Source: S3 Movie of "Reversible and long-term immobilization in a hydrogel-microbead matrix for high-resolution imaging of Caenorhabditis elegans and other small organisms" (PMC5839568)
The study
The authors hold living C. elegans still without anesthetic, in a Pluronic F127 gel that sets at room temperature, between a slide and coverslip kept apart by microbeads that gently compress the worm. They test whether this allows high-resolution and long-term imaging.

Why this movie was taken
It is a time-lapse of the mitochondrial network in body wall muscle, between the head and mid-region of one worm held with 30 µm beads (a spacing used for adults). The reporter is Pmyo-3::mito::GFP: GFP targeted to mitochondria in muscle (green). No RNAi treatment is mentioned. Single panel, 63× objective, fluorescence (wide-field or confocal is not stated for this movie). Printed labels mark the gel outside the worm and the body wall muscle; two white arrows point to an area of interest. The printed clock (H:M) runs from 00:00 to 00:30; the caption says 5 s intervals, but the file has fewer frames than that implies. Scale bar 20 µm.

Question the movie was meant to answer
Does the arrangement of mitochondria in the muscle change over 30 min, where and how, and how steady does the worm stay?

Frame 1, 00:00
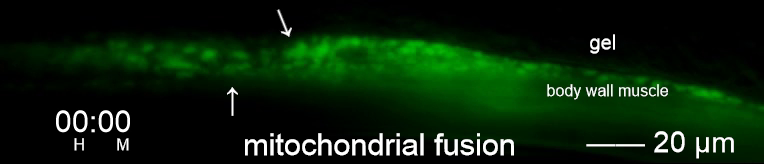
Body wall muscle cells run along the worm just beneath the cuticle and hypodermis, with their contractile filaments on the outward side and a cytoplasmic belly holding the nucleus on the inward side. In adult worm muscle generally, mitochondria form tubules in parallel arrays along the filaments' I-bands, within reach of the belly a few micrometres deeper, and they fuse and divide with neighbouring tubules (PMC5482996). FZO-1 fuses the outer membrane and EAT-3 the inner one, while DRP-1 drives fission. Fusion mixes contents and membranes; fission allows redistribution and removal. Because mito::GFP is made only in muscle, the signal here maps mitochondria of the body wall muscle. The movie asks whether this balance visibly reshapes the network over 30 minutes in an unanesthetized worm under gentle compression.

At the start, the muscle holds many separate-looking granules and short rods rather than parallel tubules, although a strip seen edge-on could make tubules look like dots. Near the arrows, a sparsely filled stretch separates a group of discrete mitochondria from a denser cluster, possibly marking a border between two muscle cells. A dim oval within the dense cluster may be a nucleus that mitochondria skirt; that reading assumes a strain without nuclear GFP, since one strain with this reporter also labels muscle nuclei (PMC6478650). The smooth glow deeper in the body is probably out-of-focus muscle. The printed "mitochondrial fusion" is the authors' interpretation; one frame cannot show fusion.

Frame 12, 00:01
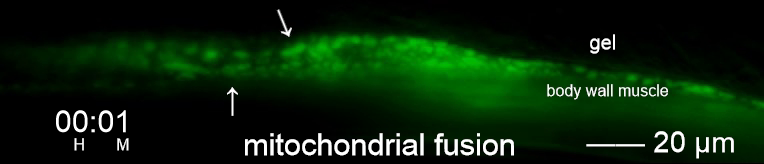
The muscle's tapering end is slipping toward the arrowed region while the rest of the worm stays well held. Over about a minute the mitochondria of the taper slide 2–4 µm toward the cluster, farther on the inner side than beside the cuticle, whereas those around the presumed nucleus and beside the lower arrow move less than a micrometre and the body edge barely changes.

So many mitochondria moving together, with the shift graded along the strip and across its depth, fits a weak contraction or small roll of the tissue better than independent transport of organelles. Without anesthetic, the muscle presumably remains able to contract, and the gel may not suppress motion this small.

Just below the upper arrow, a blurred wedge sharpens within the first minute into a smooth, slanting rod roughly 7 µm long. It could be a tubule, or a few mitochondria lying end to end, and it probably came into focus rather than forming, since small mitochondria along the muscle's inner margin become clearer at the same time. The sparse stretch between the two groups persists, and no pair can be followed convincingly into one, so fusion is not yet shown.

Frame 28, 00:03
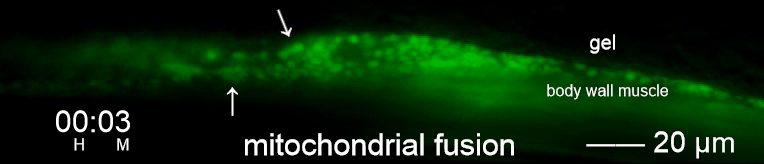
The muscle keeps its overall mitochondrial layout over these two minutes, while its depth within the focal plane seems to drift slightly. In the dense cluster, crowded mitochondria now separate into distinct round profiles, and the oval they surround has a cleaner border. That oval stays in almost the same place, which strengthens the suggestion that it is a nucleus excluding mitochondria, although the reporter cannot confirm it.

Over the same interval, mitochondria in the neighbouring group beyond the arrows soften. Opposite changes along one strip fit a slight tilt or relaxation of the muscle, or focus drift, better than network-wide fission or fusion.

Just inside the lower arrow, small mitochondria become more visible and the sparse stretch looks more filled, so the possible cell border is less distinct. They could have moved into focus or been carried there by the muscle. No two separate mitochondria can be followed into one, so fusion remains unproven.

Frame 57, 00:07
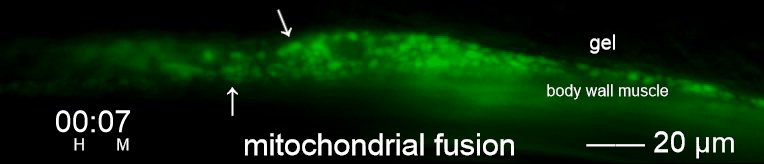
The muscle holds a nearly stable mitochondrial arrangement over these four minutes, so any fusion and fission are not producing a visible net change. The dense cluster remains granular, mitochondria still surround the presumed nucleus, the slanting rod below the upper arrow persists, and small mitochondria still bridge the arrowed stretch.

At 00:05 the muscle makes one brief local shortening. An elongated mitochondrial patch far along the taper moves about 5 µm toward the cluster while mitochondria at the start of the taper move 1–2 µm the opposite way, to meet it. Within one frame, about 8 s, both return to within a micrometre of where they were. Two parts of one strip approaching and separating this fast is what a weak twitch would do, probably recoiling against the gel and cuticle; a focus change would not pull them in opposite directions, and motor-driven transport would not restore so many at once. Mitochondria around the presumed nucleus hardly take part.

Deep in this cluster, some bright patches end up more compact or dimmer. Fusion could contribute, but overlapping mitochondria at slightly different depths could do the same, and no individual pair can be followed as it merges.

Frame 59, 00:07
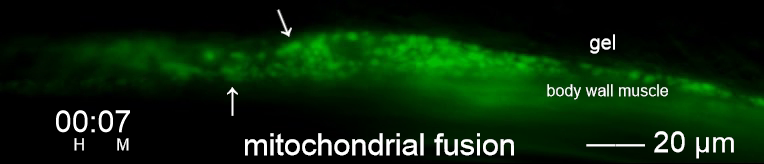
The muscle's mitochondrial network does not visibly reorganize over this interval of less than a minute. The mitochondria beside the arrows, those around the presumed nucleus and those in the tapering strip all keep their relative positions. They make a shared shift of roughly half a micrometre and then largely return, so the tissue probably carries them through a faint muscle or body movement, with the compressed worm and gel springing back. Independent transport along microtubules would not be expected to move so many together.

In the dense cluster, one broad bright patch becomes less uniform, with a compact bright part and a dimmer extension. This supports the earlier caution about overlap: several mitochondria at different depths could form such a patch, and a slight roll or focus change would alter it without any fusion or fission. Remodelling of single mitochondria could still be going on below what these crowded profiles reveal.

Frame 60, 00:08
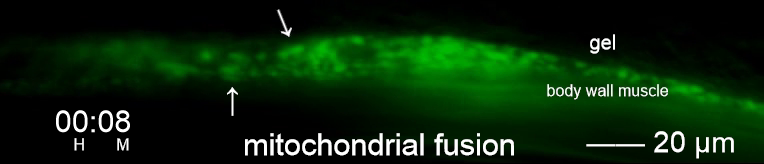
The muscle at the start of the taper has shortened and thickened in what is probably a brief contraction, so its mitochondria now look merged without good evidence that they have fused. Within one frame, about 8 s, mitochondria far along the taper move 4–5 µm toward the cluster, while those around the presumed nucleus move about 2 µm the opposite way, toward the taper. Between them the muscle's outer edge bulges outward by about 1.5 µm. Beside the lower arrow mitochondria stay distinct and shift less than a micrometre away from the cluster, as if lightly stretched.

Tissue drawn in from both sides toward a swelling strip is the pattern a contracting muscle makes; focus drift alone would not produce it, although a change in depth and movement during the exposure probably add to the blur. Granules that were separate at 00:07 blend into broader, smoother patches, one of them drawn out along the strip. Fusion joins individual mitochondria at contact sites and would not blur so many neighbours together while moving the tissue around them.

The smooth, elongated patch is therefore a poor indicator of a tubule. If separate granules reappear in the same places, displacement is favoured; a lasting continuous rod in sharp focus would strengthen the case for fusion.

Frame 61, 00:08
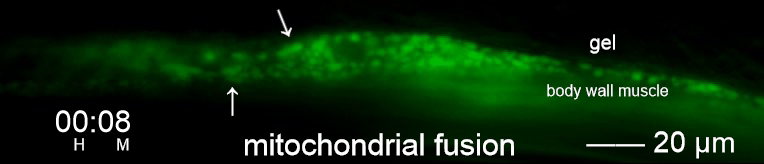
The muscle has relaxed in a single frame, and its mitochondria again appear as separate bodies, so the merging seen a moment ago was probably displacement rather than fusion. The taper slides about 5 µm back out, the mitochondria around the presumed nucleus move back the other way, and the bulge in the outer edge subsides. Granules reappear throughout the dense cluster and tapering strip at the same time. Where the smooth, elongated patch lay, there are now several small bodies close together, though the match is not exact enough to pair each one with an earlier granule.

To explain this by remodelling, many mitochondria would have had to fuse and then divide almost together, returning to a similar pattern. A contraction that relaxes, helped by the recoil of gel and cuticle, is simpler, and it also explains why both flanks of the strip reverse their opposite movements. Recovery is close but not perfect: the far taper rests 1–2 µm farther out than before. Mitochondria beside the lower arrow moved only about a micrometre, so the disturbance was local. Fusion of single pairs remains possible but is not shown.

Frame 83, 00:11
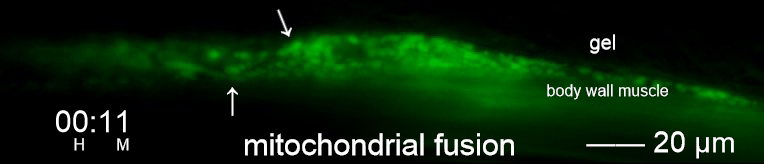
The muscle keeps its mitochondrial layout until about 00:10, apart from one weaker twitch at 00:08, when mitochondria at the start of the taper and around the presumed nucleus move 1–2 µm toward the taper and are back one frame later. At 00:11 it makes a different kind of movement: mitochondria far along the taper jump about 3 µm outward along the strip and nearly 2 µm inward toward the body, while those near the arrows shift by less than a micrometre. A part of the worm slipping or bending in the gel could do this.

Beside the lower arrow, thin slanting linear profiles and a dark slanting gap become clear at 00:10–00:11, just before that jump, where small separate bodies were more evident. The cluster softens only slightly meanwhile. These lines are candidates for elongated mitochondria, and end-to-end fusion could produce such shapes. Tubules already present at another depth, or granules lined up along a cell margin, are at least as likely, and no individual mitochondria can be followed joining. The slanting rod below the upper arrow still keeps its place. If the lines stay smooth as this region's focus changes, real remodelling becomes more plausible.

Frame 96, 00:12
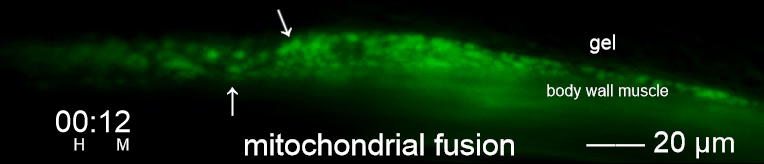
The thin lines beside the lower arrow resolve into a slanting row of small mitochondria, which weakens the case that they were newly fused tubules. Over about a minute the row keeps its place and slant but looks beaded by 00:12, so granules lined up, perhaps along a cell margin, explain the lines better than one smooth tubule.

The muscle has not settled back. Mitochondria far along the taper stay about 3 µm out from where they lay before 00:11, so that part of the worm seems to have slipped to a new resting position, while the dense cluster and the presumed nucleus hold still to within half a micrometre. In the outer part of the cluster, where it begins to taper, mitochondria that looked blended near the cuticle resolve into short, stacked bodies with little sideways movement. Fission could separate them, but several profiles sharpening together in place fit a small change in depth better. Deeper in, one wedge-shaped bright patch persists throughout. It may be a larger mitochondrion or several lying close together; since its formation from separate partners cannot be followed, it does not demonstrate fusion.

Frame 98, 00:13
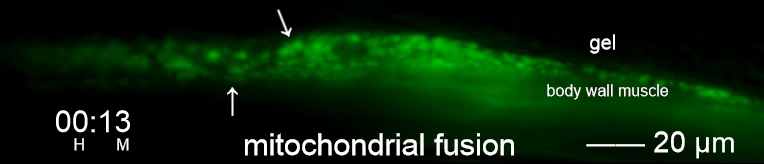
The muscle makes another one-frame twitch, at 00:12, and recovers by the next frame, leaving its mitochondrial layout essentially unchanged. Mitochondria around the presumed nucleus slide about 2 µm toward the taper, those far along the taper slide about 2 µm the opposite way, toward the cluster, and the muscle's outer edge between them bulges outward by about a micrometre. This is the same pattern as at 00:08, converging on the start of the taper, so the same stretch of muscle is probably contracting again. Beside the lower arrow, the small separate mitochondria barely move, shifting slightly away from the cluster. Everything returns to within about a micrometre of its starting point.

Near the start of the taper, mitochondria briefly form a smooth arch around a dark gap, but this breaks up on return into patches much like the earlier ones. Some stacked bodies near the cuticle remain less sharply divided than before. Fusion could do that, but incomplete return to the same depth is simpler, and no joining can be followed.

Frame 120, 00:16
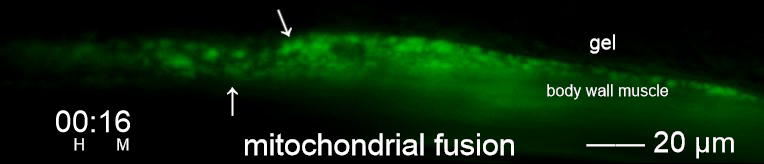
The muscle makes no abrupt twitch during these three minutes, but mitochondria just below the upper arrow visibly change their arrangement. The slanting rod there, slightly beaded until now, gives way by 00:14 to two rounded bodies about 4–5 µm apart with a dark gap beneath them, and by 00:16 the two look linked again. Fission followed by fusion of one tubule could do this, and the calm makes smearing by movement unlikely. The dip between the bodies is shallow, however, never more than about a fifth of their brightness, so two overlapping mitochondria passing through slightly different depths would look much the same.

The presumed nucleus and the mitochondria beside the lower arrow stay in place. The taper instead glides about 3 µm away from the cluster over these minutes, a slow creep that suggests the worm is still easing in the gel. Where the cluster begins to taper, a bright patch near the cuticle looks like two bodies, then one, then two, and ends broad again, which small changes in depth explain more simply than repeated fusion and fission. Farther along, mitochondria look less beaded by 00:16 while the cluster stays granular, again suggesting a slight tilt or focus drift.

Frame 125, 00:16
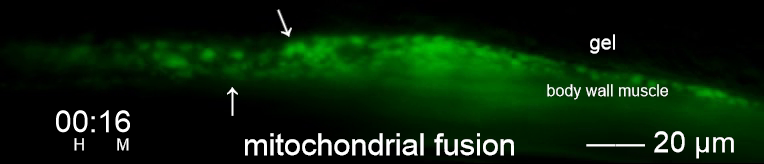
The muscle is quiet for most of this interval, then contracts or tilts abruptly in its last step. In the calm part, the two bodies below the upper arrow stay linked as one uneven band, with only a shallow dip between them; this is compatible with fusion, but their overlap in depth could give the same picture.

The last step takes one frame, about 8 s. Mitochondria along the taper move 3–5 µm toward the cluster, those around the presumed nucleus move more than a micrometre toward the taper, and the outer edge between them bulges outward by about a micrometre. Beside the lower arrow, mitochondria stay distinct and shift about a micrometre away from the cluster. This repeats the earlier pattern of both flanks converging on the start of the taper, which a local contraction of the unanesthetized muscle explains and a focus change alone does not. At the same moment two bands at the start of the taper, one near the cuticle and one deeper, become one broad, smooth glow, and the presumed nucleus loses its crisp border. Fusion would not soften the nuclear border; if the two bands separate again, displacement is the better explanation.

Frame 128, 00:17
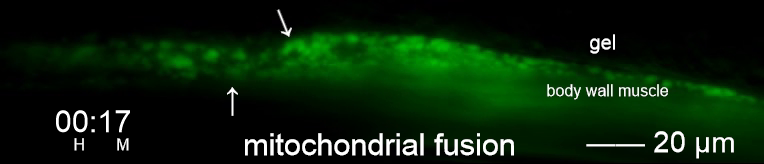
The muscle relaxes in one quick step and then holds still, so the merging at the start of the taper was displacement rather than fusion. The broad glow separates again into a band of mitochondria near the cuticle and a deeper one, and the presumed nucleus regains its border at the same time.

The whole strip reverses its earlier movements. Mitochondria along the taper slide 3–5 µm back out, those around the presumed nucleus return by more than a micrometre in the opposite direction, and those beside the lower arrow shift about a micrometre back toward the cluster. Two flanks moving apart as the edge flattens fits relaxation after a local contraction, probably helped by recoil of the gel; focus recovery alone would not do this.

Below the upper arrow, mitochondria that were two bodies at 00:15 now form a curved, nearly continuous band arching over a dark gap. This is a candidate for end-to-end joining, but it has become clear right after a tissue movement, and two or three overlapping mitochondria could make the same arch. Elsewhere, mitochondria keep their positions and shapes. The gel therefore permits small, fast movements but lets the muscle return close to its earlier arrangement.

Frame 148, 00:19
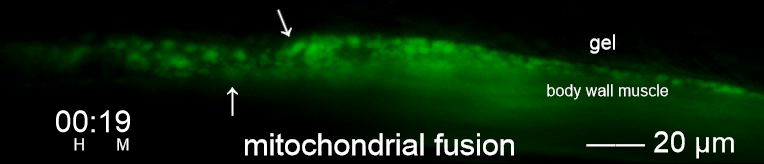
Mitochondria below the upper arrow rearrange once more. The curved band there stays continuous into the later part of 00:17, then appears to part by 00:18: the limb nearer the presumed nucleus rounds up into a compact clump, and the other straightens into a smooth, slanting rod several micrometres long that persists to 00:19. Fission of a bent tubule could do this. The rod, however, has much the same place and slant as the one present from 00:01 to about 00:11, so an existing tubule, or a row of granules, returning to the focal plane is at least as likely as a newly made one. Mitochondria around the presumed nucleus remain fairly distinct at 00:18, so general blur does not explain the change.

The muscle also tilts or creeps slowly, without an abrupt slide: the taper drifts 2–3 µm farther from the cluster, and beyond the lower arrow faint mitochondria farther along the strip gradually resolve into granules, while by 00:19 the cluster and taper have softened. The rod looks shorter by then. Apparent splitting of a large oval body beyond the lower arrow is probably the same depth change rather than fission.

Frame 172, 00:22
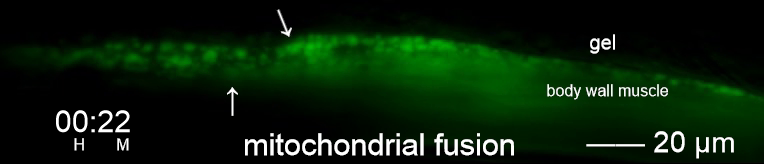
The muscle keeps changing depth slowly, interrupted by one small jump, and the rod below the upper arrow finally loses its shape. It is recognisable until just before the end of the interval, then gives way at 00:22 to a shorter, clumpier group. Fission could break up a tubule this way, but mitochondria along the cuticle now stand out as a row of small granules while those deeper in the cluster dissolve into smooth glow and the presumed nucleus loses its border. A change in depth, from muscle movement or focus drift, accounts for all of this together.

At 00:21 mitochondria in the middle of the taper jump 2–3 µm toward the cluster, and a patch farther out shifts more than a micrometre inward and stays there, probably another small twitch or slip.

Far beyond the lower arrow, a rounded, unlabelled gap about 12 µm wide opens beneath the muscle from 00:19 to 00:22, and a continuous strand of muscle mitochondria arches over it. Gut or gonad lying against the muscle could make such a gap, though it may have been uncovered by the same depth change. Nearer the arrow the rounded mitochondria stay distinct and nearly in place. No partners are seen joining, and the network overall remains granular.

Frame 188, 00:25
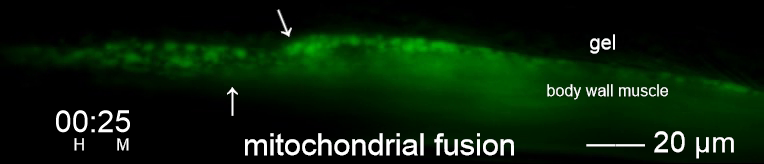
The muscle drifts partway back in depth, then shifts slightly at its far end, with no convincing net fusion of its mitochondria. From about 00:24 a dim oval reappears beneath the granules lining the cuticle, so the presumed nucleus regains part of its border, while mitochondria deeper in the cluster stay blurred. Beyond the lower arrow, the rounded mitochondria gradually give way to a finer mesh of small bodies and short links. Links between neighbours could reflect fusion, but a slightly different layer of the muscle coming into focus is likelier, since the oval changes over the same period.

Far along the taper, an elongated bright patch holds its place until about 00:24, then slides roughly 2–3 µm farther away from the cluster and slightly outward by 00:25, keeping its shape. Mitochondria beside the lower arrow barely move, so the tissue probably carried the patch in a weak local contraction or roll. The slanting rod does not return, which leaves its identity as a fused tubule unsupported.

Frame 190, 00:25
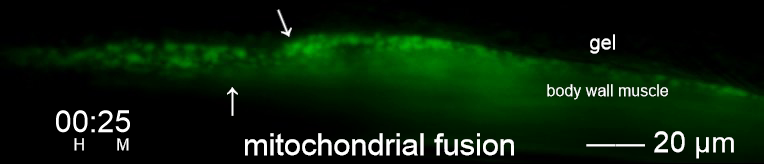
The muscle makes its strongest twitch so far and recovers by the next frame. An elongated mitochondrial patch far along the taper, if it is the same one throughout, is carried nearly 8 µm toward the cluster, while mitochondria around the presumed nucleus move about 3 µm the opposite way, toward the taper. Between them the muscle's outer edge bulges outward by about 2 µm. One stretch of the strip thus shortens and thickens while mitochondria beside the lower arrow hardly move. A brief contraction centred near the start of the taper, relaxing with help from the gel and cuticle, explains this well, and its repetition of the pattern at 00:08, 00:12 and 00:16 suggests that the same region keeps contracting. Focus drift alone would not draw both flanks together. A bend of the worm, driven by this muscle or another, remains possible.

At the peak, mitochondria in the cluster blend and the presumed nucleus narrows to a slit, but separate granules and the oval reappear on return, so fusion is not needed. Mitochondria at the start of the taper end 1–2 µm closer to the arrows, showing that recovery is incomplete there.

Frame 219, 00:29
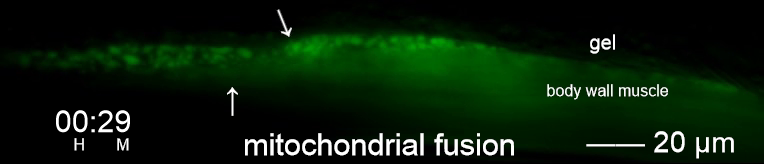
The muscle returns to slow movement after its twitch, and over these four minutes its mitochondria show no convincing fusion. The granules lining the cuticle in the dense cluster hold their row, while the presumed nucleus beneath them gradually loses contrast. The two ends of the strip creep toward each other: an elongated patch far along the taper first rests about 2 µm out, then slides 4–5 µm toward the cluster after 00:26, and mitochondria beside the lower arrow move about a micrometre toward it. Slow shortening or bending of the worm would do this, so the gel permits creep as well as twitches.

Beyond the lower arrow, two neighbouring mitochondrial patches behave differently. One stays compact and nearly in place throughout. The other, slightly nearer the arrow, is bright until about 00:26, then fades into a mesh of smaller bodies by 00:29. Farther out, a continuous wavy strand becomes beaded over the same minutes. Fission could fragment large or long mitochondria this way, but no dividing body can be followed, and detail throughout this stretch is sharpening, so a small tilt revealing another layer is likelier.

The deeper glow and the mitochondria along the taper dim too. Photobleaching or a depth change could cause this, so it should not be read as loss of mitochondria.

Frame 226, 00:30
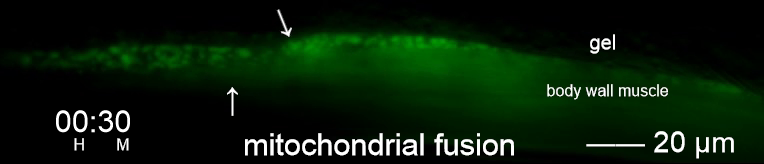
The muscle makes one last small twitch and otherwise ends the recording almost still, with no net remodelling of its mitochondria. At 00:29 mitochondria beyond and beside the lower arrow and those far along the taper all move about 2 µm in the same direction along the body, while those around the presumed nucleus do not move at once; most of the shift is undone by the next frame. The row of granules lining the cuticle keeps its spacing and reappears in the same places. Beyond the lower arrow, the small bodies stay in a mesh around dark gaps, and the larger patch that faded earlier does not re-form. The mesh could be a lasting product of fission or simply the layer of muscle now in focus.

Over the 30 minutes, the clearest changes were brief, largely reversible shortenings of the muscle near the start of the taper and slow changes in depth. The nearest thing to fusion was below the upper arrow, where two bodies became linked at 00:16 and arched at 00:17, before a rod like the original one reappeared at 00:18. Overlap in depth could explain that sequence, so the printed "fusion" remains possible but unproven. The gel held the worm within a few micrometres most of the time, without abolishing what were probably local contractions.

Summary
In adult body wall muscle, mitochondria usually form tubules along the contractile filaments, shaped by fusion and fission (PMC5482996). Here the mito::GFP-labelled mitochondria looked mostly granular from 00:00, crowding around an oval that is probably a nucleus. They were carried by the living muscle more than they were visibly rearranged. One-frame twitches occurred at 00:05, 00:08, 00:12, 00:16 and, most strongly, 00:25, with a smaller shift at 00:29. From 00:08 on, the four larger ones shared a pattern: the far taper moved toward the cluster (nearly 8 µm at 00:25), the presumed nucleus moved 1–3 µm the opposite way, and the muscle edge between them bulged outward. This fits repeated local contraction near the start of the taper, relaxing within about 8 s. Merged-looking mitochondria separated again each time.

Below the upper arrow, a slanting rod present from 00:01 gave way to two bodies by 00:14. These looked linked at 00:16, formed an arch at 00:17, and from 00:18 a rod lay again in much the same place until about 00:22. From about 00:19 the muscle also changed depth slowly, and by 00:30 the network was dimmer and still granular.

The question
The movie answers this partly. The visible arrangement changes chiefly below the upper arrow, in the dense cluster and along the taper, mostly through reversible tissue movement and slow depth change. The cluster blends at 00:08 and is granular one frame later; by 00:22 and 00:30 a cuticle-side row is sharp while deeper mitochondria blur. Fusion, the authors' printed interpretation, is possible in the two-body-to-arch sequence at 00:14–00:17. It is not demonstrated, because the dip between the bodies was shallow and a similar rod had lain there earlier. The worm stays within a few micrometres most of the time, with brief larger local excursions and slow creep of the taper. In the authors' mid-region movie, mitochondria stayed within a micrometre at every time sampled, so this mount can hold muscle stiller than it did here. Focus drift cannot be separated from tilt for the slow changes, but it cannot explain the opposed movements of the twitches.

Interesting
1. Granular mitochondria from the start. They could be fragmented by compression, illumination, age or reporter expression, or be tubules seen edge-on; ageing fragments muscle mitochondria, and high-copy *myo-3* reporters can cause artefacts (PMC12134471). I am confident of the granular look, not the cause. Take z-stacks at different bead spacings and light doses, including worms freshly mounted without compression and a single-copy reporter, and compare *drp-1* and *fzo-1* mutants.

2. Local, recoiling contractions. Four times, at 00:08, 00:12, 00:16 and 00:25, both flanks converge on the start of the taper while the edge there bulges, suggesting that one stretch of muscle keeps contracting in the gel. Worms in another hydrogel also push against it by micrometres as their muscle contracts (PMC6123791). I am confident that tissue shortened and thickened locally, less sure that this muscle drove it. Image muscle GCaMP alongside a mitochondrial marker, with levamisole-resistant *unc-29* mutants, which lack a subunit of one muscle acetylcholine receptor (PMC5931475), for comparison.

3. Rod, two bodies, arch, rod (00:11–00:18), and a patch giving way to a mesh (00:26–00:29). The first, below the upper arrow, is the best candidate for fusion and fission; the second, beyond the lower arrow, could be fission. Layers passing through focus are likelier for the mesh and at least as likely for the rod; my confidence in remodelling is low. Use fast z-stacks with tagged DRP-1, and photoactivatable matrix GFP to test whether neighbours share contents.

